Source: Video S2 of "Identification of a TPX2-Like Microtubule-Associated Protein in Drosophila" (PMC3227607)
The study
The author characterises a Drosophila protein, Ssp1/Mei-38, called D-TPX2 in the movie labels, using RNAi and live imaging in the Drosophila S2 cell line, and tests with purified protein.

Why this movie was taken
Earlier pictures of the tagged protein in S2 cells were single time points, so here it is followed over time in living, dividing cells. The cells co-express D-TPX2-GFP (green, shows where the protein is) and mCherry-tubulin (red, shows microtubules); no RNAi is mentioned for this movie. Spinning-disk confocal, 100x lens. Two recordings run side by side: left column labelled prophase to metaphase, right column labelled metaphase to telophase. Top row is the merge; the greyscale rows are not labelled but appear to be D-TPX2-GFP (middle) and mCherry-tubulin (bottom). Images were taken every 30 or 60 s. The left clock runs from 0.0 to 18.5 min; the right has its own clock from 0 min and goes black before the left ends. Scale bar 5 µm.

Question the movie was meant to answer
Where is D-TPX2-GFP in the cell at each stage of mitosis, and how does its distribution compare with that of the microtubules?

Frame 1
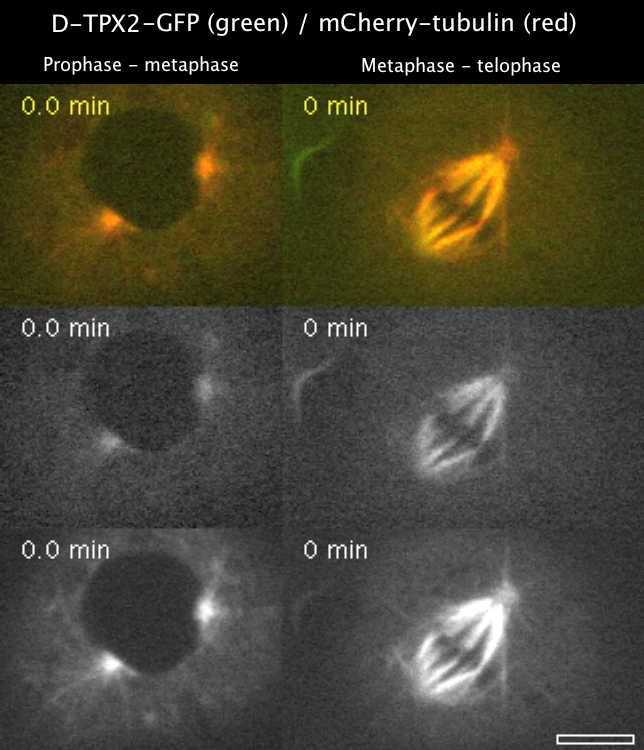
A dividing S2 cell builds its spindle from microtubules that grow from centrosomes and, as known from other work, also from around chromosomes and from existing microtubules. Kinetochore fibres, the bundles that hold and pull chromosomes, form the spindle's core, while astral microtubules reach outward. Vertebrate TPX2 promotes microtubule assembly and activates Aurora A; importins restrain it until Ran-GTP frees it near chromosomes. This recording asks which of these microtubule populations the fly protein joins, and when.

The prophase cell still has a closed nucleus, since its round interior excludes mCherry-tubulin. Its two centrosomes have already separated along the nuclear surface and each organises an aster. D-TPX2-GFP is concentrated at both, but weakly, and barely marks the astral fibres. The nucleus is also dark for D-TPX2-GFP, unlike vertebrate TPX2, which is largely nuclear before envelope breakdown.

The metaphase cell has a bipolar spindle, and D-TPX2-GFP coats its thick bundles, probably kinetochore fibres, which leave a central gap where the unlabelled chromosomes should lie. Tubulin marks the centrosome at the sharper pole and its astral fibres more clearly than D-TPX2-GFP does, suggesting a preference for spindle bundles. A curved D-TPX2-rich fibre nearby, with little tubulin signal, probably belongs to a neighbouring cell.

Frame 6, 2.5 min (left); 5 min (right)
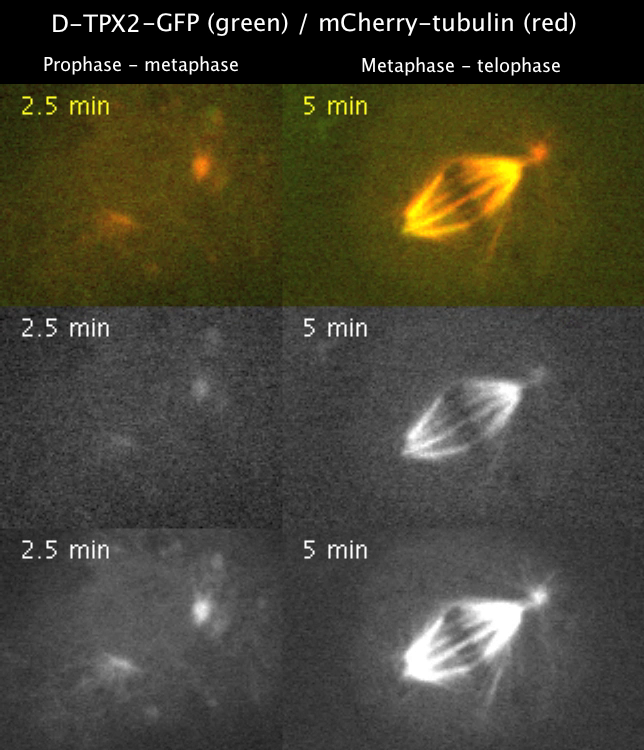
The prophase cell has opened its nucleus, so its microtubules can now reach the chromosomes. The nucleus still largely excluded both proteins at 1.5 min, was part-filled at 2.0 min and by 2.5 min slightly exceeded the surrounding cytoplasm in both, so its barrier failed within about a minute. In S2 cells this begins with openings in a membrane that otherwise persists for a time (PMC6003134). Tubulin and D-TPX2 fill the space alike, so D-TPX2 is not yet gathering on fibres, and only weak signal remains at the centrosomes. The asters have also thinned, perhaps through microtubule turnover, although a focal shift could contribute. Fly D-TPX2 lacks the nuclear localisation signals through which importins hold vertebrate TPX2 (PMC12669969), so Ran-GTP may not be what controls its later loading.

The other cell remains in metaphase, with its spindle bundles still meeting around the chromosome gap. One centrosome sits 1 to 1.5 µm beyond its pole, joined by a thin link, and has done so since the recording began. D-TPX2 stays strong on the focused bundle ends but faint on this tubulin-rich centrosome, strengthening the case for spindle-bundle preference and showing that these bundles hold a pole together without a closely attached centrosome.

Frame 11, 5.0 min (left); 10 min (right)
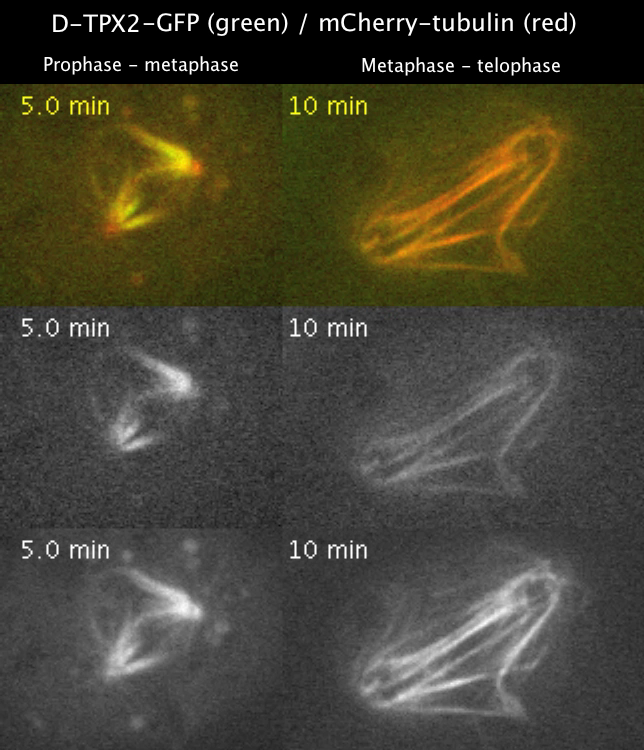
In the cell that has just opened its nucleus, D-TPX2 now loads onto spindle microtubules. About a minute after it entered, at 3.5 min, it marks short fibres inside the former nuclear area, and by 5.0 min these have lengthened into two facing half-spindles. The D-TPX2-to-tubulin ratio on the new fibres peaks at 4.0 min, about twice that of the prophase asters, then begins to settle, while the centrosomes beside them stay tubulin-rich. This supports selective recruitment to forming spindle bundles. In fly oocytes a kinetochore-concentrated phosphatase, PP2A-B56, appears to license this protein's spindle binding (PMC12669969), and something similar may act here, although the movie cannot show where these microtubules nucleated.

The other cell enters anaphase. Its half-spindle fibres probably begin shortening toward the poles between 6 and 7 min, before the poles move apart from about 9 µm at 7 min to 12 µm at 9 min. D-TPX2 dims sharply at the poles from 8 to 10 min, but much of this follows the loss of dense polar microtubules, which the tubulin signal hides because it was too bright to display. On fibres of equal tubulin brightness, D-TPX2 falls by only about a fifth by 10 min. It stays on interpolar bundles and on long peripheral fibres converging at one side.

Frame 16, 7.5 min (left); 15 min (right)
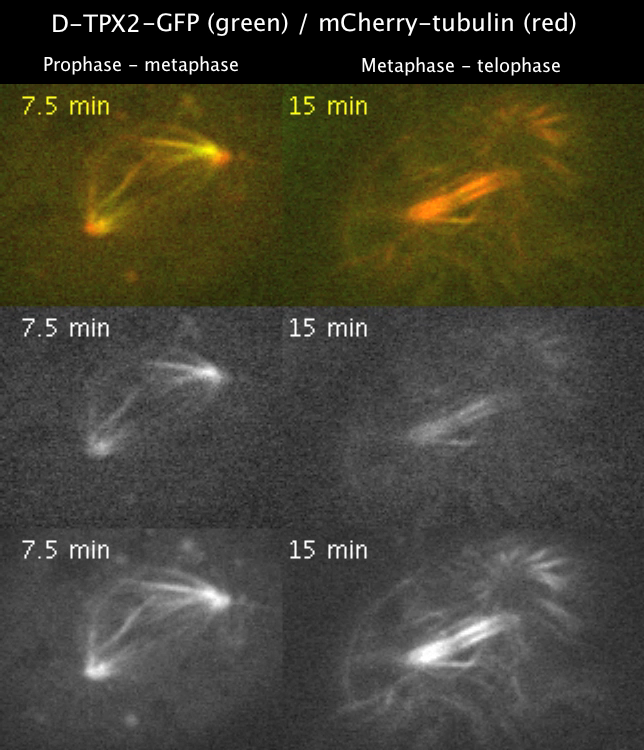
The newly assembled prometaphase spindle is now elongating: its poles separate by about 40% between 5.0 and 7.5 min, to roughly 10 µm, while its fibres lengthen into slender arcs between them. Outward sliding by motors such as kinesin-5, together with microtubule growth, is the likely cause. D-TPX2 spreads along these fibres but stays densest near the poles, just inside the tubulin-rich centrosomes, so its early loading develops into a graded spindle distribution.

The other cell reorganises its anaphase spindle for telophase. Most of its polar fibres disappear from 11 to 12 min, the peripheral ones shrink to remnants, and by 13 min the remaining interpolar microtubules form a compact central bundle, probably held by crosslinkers. At 12 min the cytoplasm is notched on one side between two lobes, which suggests a furrow, and one lobe holds a round area that excludes both proteins, probably the chromosomes or a re-forming nucleus. New tubulin-rich fibres appear over the far side of one daughter as a bright arc at 13 to 14 min, then radiate by 15 min. D-TPX2 marks both this array and the central bundle in similar proportion to tubulin, only modestly less than in metaphase, so it remains a microtubule-bound protein after anaphase.

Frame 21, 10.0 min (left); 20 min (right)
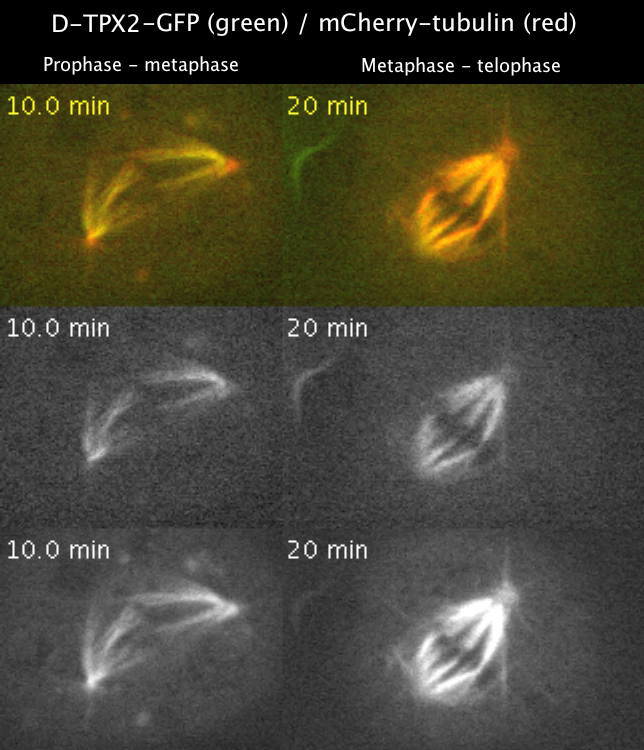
The prometaphase cell is sorting its spindle into distinct bundles, probably as kinetochores capture and stabilise microtubules. Its poles have moved only slightly further apart by 10.0 min, so elongation has slowed. The fibres now form clearer groups from each pole, with a weak region between them. D-TPX2 lines these bundles more evenly and is less concentrated near the poles, consistent with binding along stabilised fibres; the centrosome tips stay tubulin-rich. Without a chromosome marker, alignment cannot be judged.

The telophase cell dismantles its central bundle and builds an interphase-like network. At 16 min a curved bundle joins the central one and skirts a round tubulin-poor region, probably a re-forming nucleus. The central bundle is still compact at 18 min, but by 19 min it has broken into two clumps. D-TPX2 still marks these clumps at a slightly lower proportion to tubulin, and is hard to see on the thin network fibres, which are also weak in tubulin. In other work it associates with interphase microtubules in S2 cells (PMC12669969). It shows no clear nuclear accumulation.

The metaphase spindle labelled 20 min is a repeat of the opening image, down to the neighbouring curved fibre, so it does not show D-TPX2 reloading.

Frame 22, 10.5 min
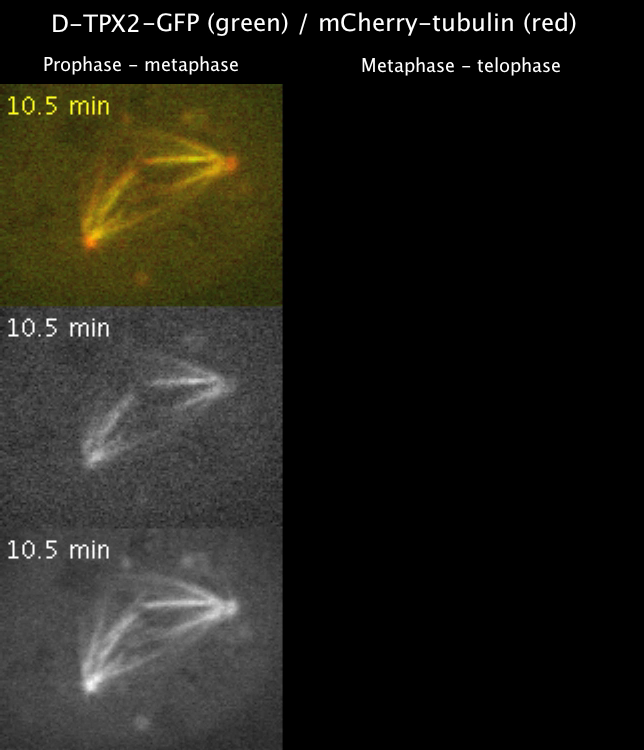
The prometaphase spindle holds its length while its fibres continue to resolve into separate bundles: over this half minute the poles stay about the same distance apart. One straight, dense bundle from one pole now nearly meets a bundle from the other at an angle, close to the spindle's middle. They may be the kinetochore fibres of one chromosome's two sisters, but overlapping interpolar microtubules could look similar without a chromosome marker.

D-TPX2 is strong along both bundles but fades before their facing ends, where tubulin continues, so it seems sparser near the ends away from the poles. Tubulin also shows thin fibres arching outside the main bundles and others crossing the spindle between the poles; D-TPX2 marks these only faintly. This supports its preference for dense spindle bundles, with centrosomes still tubulin-rich, although a small focal shift may have brought some fibres into view.

The second recording has ended, so its blank panel says nothing about the daughter cells.

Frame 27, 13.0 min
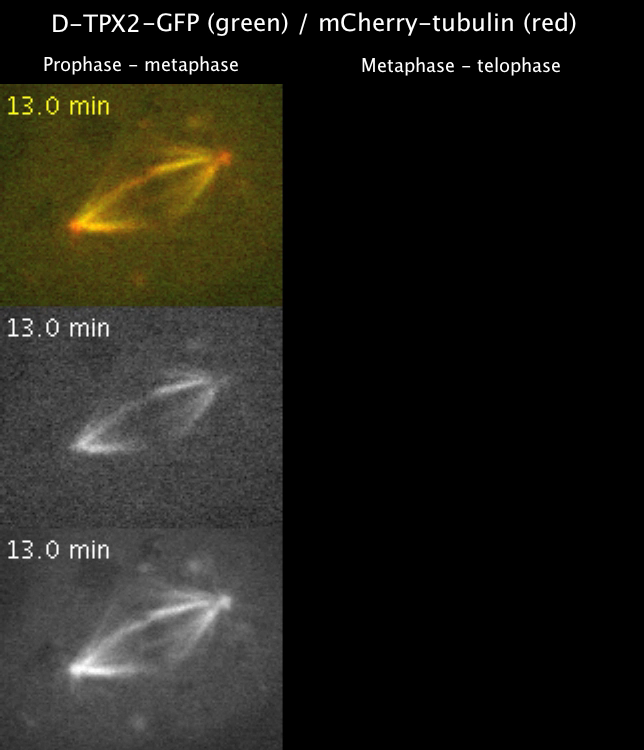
The prometaphase cell is consolidating its spindle into fewer, thicker bundles without lengthening it: the poles stay about the same distance apart while their axis tilts slightly. On one flank, the two bundles that met at an angle straighten into a smooth, nearly continuous arc by 12.5 min, as expected if opposing pulls align sister kinetochore fibres across a chromosome. Tubulin runs through the join, however, so overlapping interpolar microtubules, or bridging fibres like those known in human cells, may contribute.

On the opposite flank, one pole gains a dense bundle from about 11.5 min, and by 13.0 min the other pole's bundle points toward it across a gap, possibly occupied by a chromosome. Meanwhile the thin outer and pole-spanning fibres fade, through turnover, bundling or a focal shift.

D-TPX2 appears on the new bundle as it thickens, but stays weaker at the arc's join and on the tubulin-rich centrosomes. This strengthens the link to dense, pole-connected bundles, though not proof that they are kinetochore fibres.

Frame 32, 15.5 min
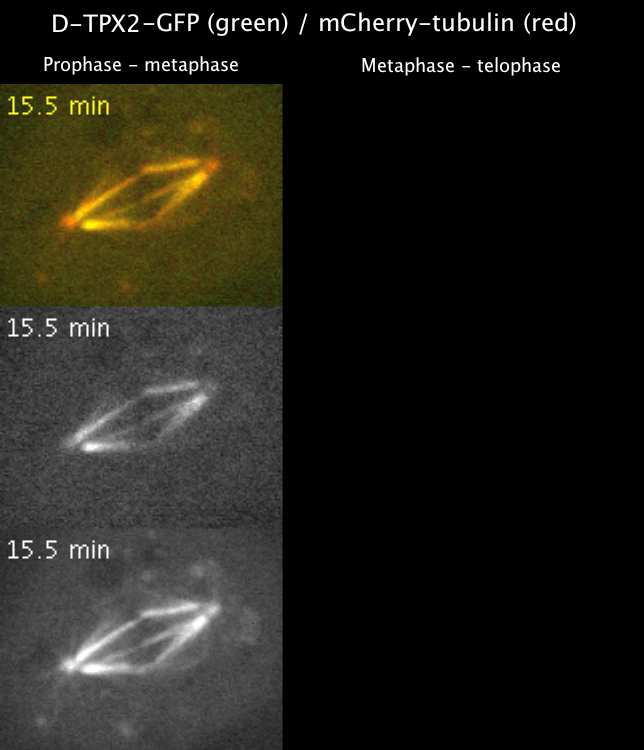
The spindle is settling toward a metaphase-like form: its poles stop holding their distance and draw in by about 5%, while pole-connected bundles pair up across the middle. Inward forces or depolymerisation at the fibre ends could shorten it, although slight tilting could mimic this. On the flank that had a gap at 13.0 min, fibres from the two poles now meet at a blunt angle by 15.5 min, with thin tubulin running through the join. They may be sister kinetochore fibres linked by a bridging fibre, or simply overlapping interpolar microtubules. The opposite arc, smooth until 15.0 min, bends again at its join, so its earlier straightening was not a lasting sign of tension. Inner fibres also resolve from about 14.5 min, whereas outer arching fibres show briefly then and fade, through turnover or focus.

D-TPX2 is strongest on the bundles' pole-facing segments and weak at both joins. Its brightest ends sit just inside the tubulin-rich centrosomes, most clearly at 15.5 min. This supports binding to focused bundle ends rather than centrosomes, and suggests that dense pole-facing ends recruit it better than the sparse midzone microtubules do.

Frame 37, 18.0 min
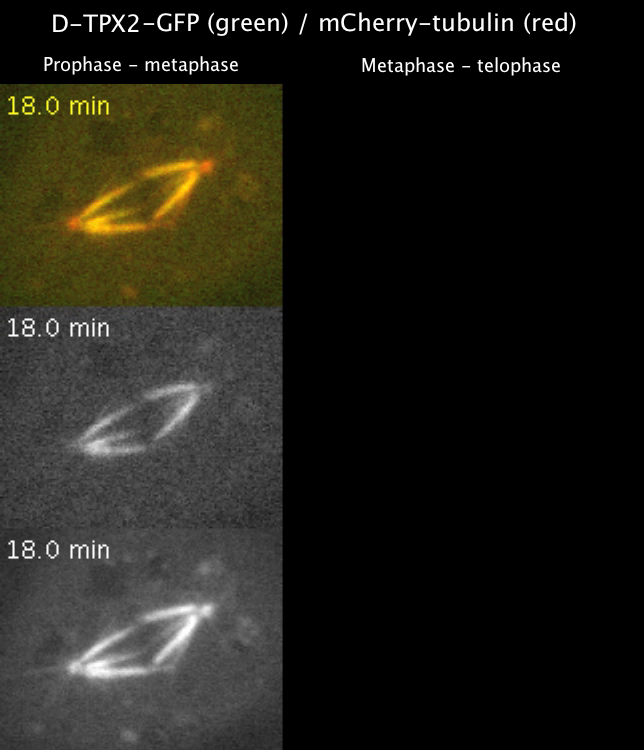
The spindle is tightening into a metaphase-like form, with its bundles focusing at the poles and ending more distinctly near the middle. Near one pole, two bundles that were still splayed at 15.5 min come together by 17.0 min, leaving the centrosome as a separate tubulin-rich dot beyond their D-TPX2-rich ends. Ncd and dynein focus kinetochore fibres in S2 cells and probably do so here. The poles keep drawing together, by about another 6% since 15.5 min, mostly after 16.5 min, perhaps through inward forces, although tilting could mimic this.

From 16.5 min, D-TPX2 gaps sharpen at both flank joins while thin tubulin still crosses them, so these bundles look more like kinetochore fibres facing chromosomes, with sparse bridging or interpolar microtubules between. The inner pole-spanning and outer arching fibres fade by 17.0 to 17.5 min, through turnover or focus. D-TPX2's brightest pole-side patch dims until 17.5 min and mostly recovers by 18.0 min. Tubulin dips and recovers with it, so this is probably a change of focus or bundle density rather than D-TPX2 leaving the pole-facing ends.

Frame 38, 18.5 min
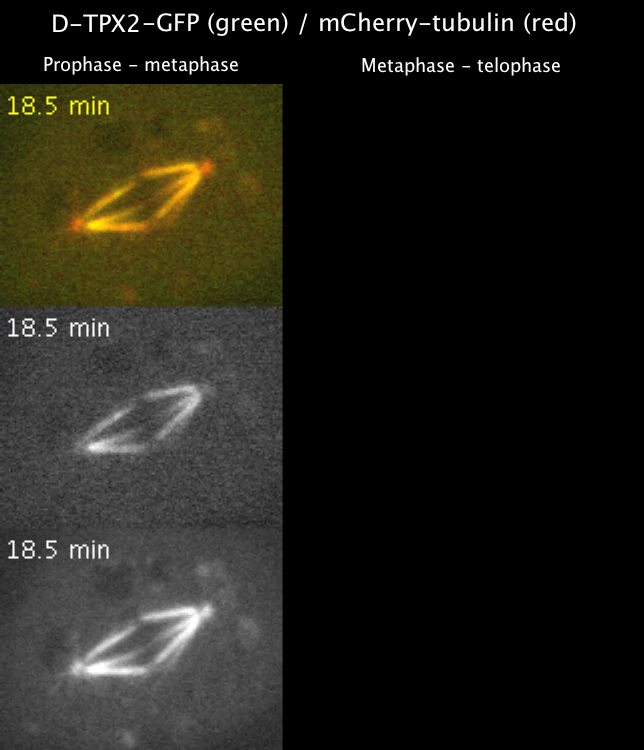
The spindle holds a metaphase-like form without starting anaphase, about 16 min after its nucleus opened: the poles stay nearly the same distance apart, and the bundles still stop short of one another on both flanks. At about 9.3 µm it is roughly a tenth shorter than its longest, near 13 min. The recording ends here, and without a chromosome marker full alignment remains unproven.

Within this half minute, D-TPX2 looks slightly more concentrated where bundles converge just inside one centrosome, while the inner fibre from that pole fades. At the opposite pole an inner fibre resolves beside the thick bundle, in both D-TPX2 and tubulin. Motor-driven focusing and bundle movement could produce this, but so could a small change of focal plane.

Both centrosomes and the thin astral fibres remain tubulin-rich and D-TPX2-poor. Together with the earlier frames, this supports D-TPX2 joining mainly dense spindle bundles, probably kinetochore fibres, after nuclear opening. In the other cell it then dimmed mainly as those dense bundles broke down in anaphase, staying at a modestly lower level on the microtubules that remained.

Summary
The S2 cells build a spindle from dense microtubule bundles that meet at two poles, and D-TPX2 loads onto those bundles soon after nuclear opening. In the first cell, the nucleus excludes both proteins at 0.0 min, with weak D-TPX2 at the separated centrosomes. The nuclear barrier fails between about 1.5 and 2.5 min. D-TPX2 marks short fibres inside by 3.5 min and two half-spindles by 5.0 min. The spindle lengthens quickly until about 7.5 min, holds near 10.5 µm to about 13.5 min, then shortens by about a tenth as its fibres gather into fewer, pole-focused bundles, probably kinetochore fibres. It has a metaphase-like form by 18.5 min, without anaphase.

The second cell starts in metaphase. Its fibres probably begin to shorten between 6 and 7 min and its poles separate from 7 to 8 min. D-TPX2 dims by 10 min, mainly as dense polar bundles are lost. By 13 min a compact central bundle has formed; by 19 min it has broken into two clumps, still marked by D-TPX2, within an interphase-like network.

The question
D-TPX2-GFP sits weakly at centrosomes in prophase (0.0 min), enters the nuclear area as the nucleus opens, and loads onto spindle fibres in prometaphase (3.5 to 5.0 min). It lines dense bundles through metaphase (left 10.5 to 18.5 min; right 0 to 5 min). In anaphase and telophase it is dimmer overall but stays on interpolar, central-bundle and new daughter-side microtubules, at about a fifth less than in metaphase for the same tubulin brightness. Tubulin is relatively stronger at centrosomes, astral fibres and the thin fibres crossing the bundle joins. The movie answers clearly for overall distribution, but only partly for kinetochore fibres, because chromosomes are unlabelled, the densest metaphase tubulin is too bright to compare, and only two cells are shown. In other S2 cells the tagged protein was on spindle microtubules in all mitotic phases (PMC9323100).

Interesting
1. D-TPX2 is kept out of the prophase nucleus and loads about a minute after entry. Nuclear opening may therefore gate its access to chromosome-derived signals. The exclusion is clear, the cause a guess. The fly protein lacks nuclear localisation signals, and in oocytes PP2A-B56 promotes its spindle binding (PMC12669969), so that phosphatase is a better candidate than Ran. Forcing D-TPX2 into the nucleus, or depleting PP2A-B56 in S2 cells, would test this.

2. The D-TPX2-to-tubulin ratio is highest on the first fibres (4.0 min), about twice that of the asters, and settles by 5.5 min. I am fairly confident of this early peak. The fall in anaphase is only about a fifth, similar to a slow drift in the first cell from 12.0 to 18.5 min, so it may not reflect regulation. Ratio measurements with unsaturated tubulin and bleaching controls, and phosphosite mutants, would help.

3. In the metaphase cell, one centrosome sits 1 to 1.5 µm beyond its pole from 0 to at least 6 min, yet the D-TPX2-rich bundles stay focused. Pole focusing may not need tight centrosome attachment. I am fairly sure of the separation, but not of any D-TPX2 role. Centrosome markers, plus RNAi of D-TPX2, Ncd or dynein, could test this.

